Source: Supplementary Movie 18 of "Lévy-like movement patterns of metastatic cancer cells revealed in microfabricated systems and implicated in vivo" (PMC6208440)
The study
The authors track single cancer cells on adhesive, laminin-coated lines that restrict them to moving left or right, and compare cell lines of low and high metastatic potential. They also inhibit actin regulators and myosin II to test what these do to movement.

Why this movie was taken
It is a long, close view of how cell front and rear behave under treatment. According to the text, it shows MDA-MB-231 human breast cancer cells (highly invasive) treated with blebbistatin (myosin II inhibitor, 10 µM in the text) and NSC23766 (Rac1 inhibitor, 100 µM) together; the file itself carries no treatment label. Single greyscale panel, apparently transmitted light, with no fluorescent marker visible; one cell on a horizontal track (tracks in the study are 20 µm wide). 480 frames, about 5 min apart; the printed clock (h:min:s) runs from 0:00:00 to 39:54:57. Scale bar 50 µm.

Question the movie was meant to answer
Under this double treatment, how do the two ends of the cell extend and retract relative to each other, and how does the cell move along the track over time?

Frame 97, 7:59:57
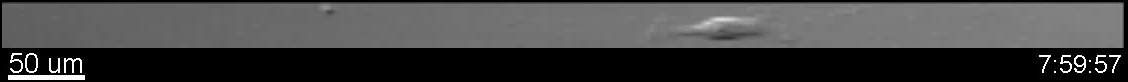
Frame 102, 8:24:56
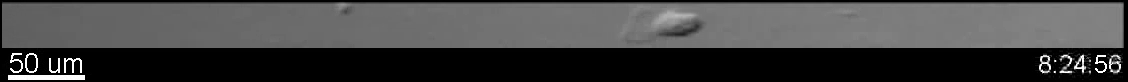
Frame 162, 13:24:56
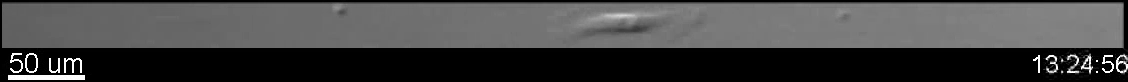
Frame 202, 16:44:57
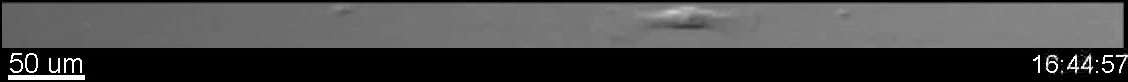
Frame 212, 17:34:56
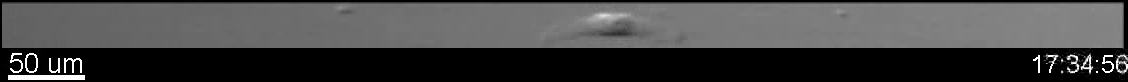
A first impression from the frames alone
Winner-becomes-loser: the end that survives one release is usually the next to fail. Seen: after 8 h the cell repeatedly spreads from both ends, one end withdraws within about 5-15 min, and the body gathers at the other. By the notes' count the losing side switched in 22 of 30 successive releases, with no regular period. That is anti-persistent, so about 2 mm of body travel gives almost no net migration. Inference: after each release the surviving end carries the older, more loaded adhesions while the bare end regrows young ones, so a two-ended adhesion clutch could alternate without a biochemical clock. The alternative is a protrusion pool that swings between the ends. Under weakened myosin II and Rac1 this would be an oscillator driven by mechanical failure rather than by contraction. One cell, with no control here.

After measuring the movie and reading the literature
Treated cancer cell lets go at alternating ends
For 32 hours one drug-treated cancer cell on a narrow track kept stretching both ways and letting go at one end, usually the opposite end from last time (24 of 32 times), but this is no more alternation than two ends that each need time to regrow would give.

What could not be tested comes first: adhesion age, load and traction are not in these films, and only two double-treated cells could be examined. The second does not show the cycle, and most of the paper's ten plotted double-treated tracks are nearly flat. Everything below concerns one cell.

The reported pattern is real there. From about 8 h the cell spreads from both ends, then one end collapses, typically by 28 um within one 5-min frame, and the body shifts about 24 um toward the end that held. Tracking with several thresholds gives 26-40 releases, and the losing side switches 67-81% of the time (main set 24 of 32), reproducing the reader's 22 of 30. This exceeds a coin flip. The body path is 1.4-1.5 mm rather than 2 mm, with a net shift of 108 um.

A coin flip is the wrong yardstick. An end that has just let go must regrow before it can let go again. Keeping each end's own waiting times but unlinking the ends gives 23 of 32 switches, against 24 observed; none of nine release definitions shows an excess. The order of losers thus needs no memory of adhesion age or load. The suggested age test is circular, since with two ends the older one is the last survivor. A length proxy for load also fails: the loser was longer in only 13 of 33 releases.

The ends are still coupled in time. Releases at opposite ends rarely come within 20 min of each other, under all nine definitions. The surviving edge speeds up just before collapse at two of three thresholds, a lead not seen in the control cell, but not at the most lamella-sensitive threshold, and 5-min frames cannot settle cause.

The control cell sheds its rear repeatedly on one side, 3 switches in 31. The Rac1-inhibited cell ends its track with four alternating releases. The CK666 cell also switches often, but by swinging as a whole rather than by stretching and letting go.

The source paper shows two-ended spreading in Supplementary Fig. 14 and calls it desynchronisation; I found no count of losers. Its figure gives 50 uM NSC23766, its text 100 uM. Two-ended oscillation, reversal and protrusion competition in this cell line on lanes are established, as are antiphase lamellipodia in melanoma cells. I rate it a new case of a known kind.

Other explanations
1. Adhesion age/load at a two-ended clutch (reader's idea; ~10%). For: releases are sudden; the losing end was advancing 25-15 min before failure in 74% of cases. Against: with two ends 'the older end fails' restates 'the loser switched', so the proposed age test is circular. A length proxy for load fails: loser longer in 13 of 33 (34.3 vs 36.2 um, p = 0.34). Untested: adhesion age, load.
2. Protrusion pool swinging between ends (~30%, overlaps the best explanation). For: antiphase and avoidance; the surviving edge speeds up in the 10 min before collapse at two of three thresholds (p = 0.039, 0.0002); no such lead in the control cell (p = 0.33-0.48). Against: p = 0.085 at the lamella-sensitive threshold; over the last 30 min the winner outgrew the loser in only 15-17 of 31; in the aligned traces the loser was still advancing until onset. Slow onset between 5-min frames could mimic the lead.
3. Release-triggered spreading: the surviving end advances 1.4 um/min during release. Explains the body jump, not the next loser.
4. Failure-driven oscillator specific to weakened myosin II and Rac1 (<10%). Against: absent in the other double-treated cell; two-ended stretch and alternation occur with Rac1 inhibitor alone, four releases. The CK666 cell is weaker counter-evidence than it looks, because its mode differs.
5. Tracking or drift artefact (<3%). Against: debris lines move little while the cell swings by tens of um; snaps visible by eye.
6. Footprint left on the track (~10%). For: body stays within 139 um, MSD flattens. Not testable here.

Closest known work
Nearest: PMC11062138 (review of mesenchymal cells on 1D lanes; passages read). Same: MDA-MB-231 cells on lanes, a spread state with both ends oscillating, a moving state with oscillating rear, spontaneous reversals, clutch stick-slip, protrusion competition (Hennig 2020, Ron 2020, Sens 2020, Amiri 2023 as cited there), blebbistatin experiments modelled. It says long-lasting rearward protrusions raise the chance of reversal, and debates random against deterministic reversal series. Left as new: only the count of losing ends and its null test in one blebbistatin + NSC23766 cell.
PMC5436877 (passages read). Same: two lamellipodia at opposite ends of melanoma cells in antiphase, explained as a relaxation oscillator with shared Rac/Rho pools and slow ECM feedback. Differs: melanoma on post arrays; no sudden release sequence in the passages read.
Abstracts only: PMC12757058 ('seesaw' oscillations of competing protrusions); PMC7153896 (pole-to-pole motion on short lanes, reversal at lane ends); PMC9395190 (oscillating force dipoles).
Hennig 2020, Sens 2020, Ron 2020 and Amiri 2023 themselves did not come up in the searches and were not opened.

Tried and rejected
End length as predictor of the loser: no (13/33, p = 0.34). Wait before a switch against a repeat: no difference (56 vs 66 min, p = 0.63). Growth over the last 30 min as predictor: no (15-17 of 31). End age: dropped, because it restates the switch count. Excess alternation over unlinked ends: none (0 of 9). CK666 as the same phenomenon: rejected on recheck; opposite ends let go within 20 min in 56-75% of cases, i.e. the whole cell swings, and its switching exceeds the renewal null in 2 of 4 settings (p = 0.006, 0.029; others 0.057, 0.068) but not the time-shift null (p = 0.07-0.22). There the surviving edge was moving back, not forward, before release. First tracks were unreliable because the background contained the cell; repeats crashed or gave invalid numbers and were replaced by a check. Movie 1 could not be opened. Movie 10 is too coarse. Movie 17's cell touches the frame edge at times, so its counts are approximate.

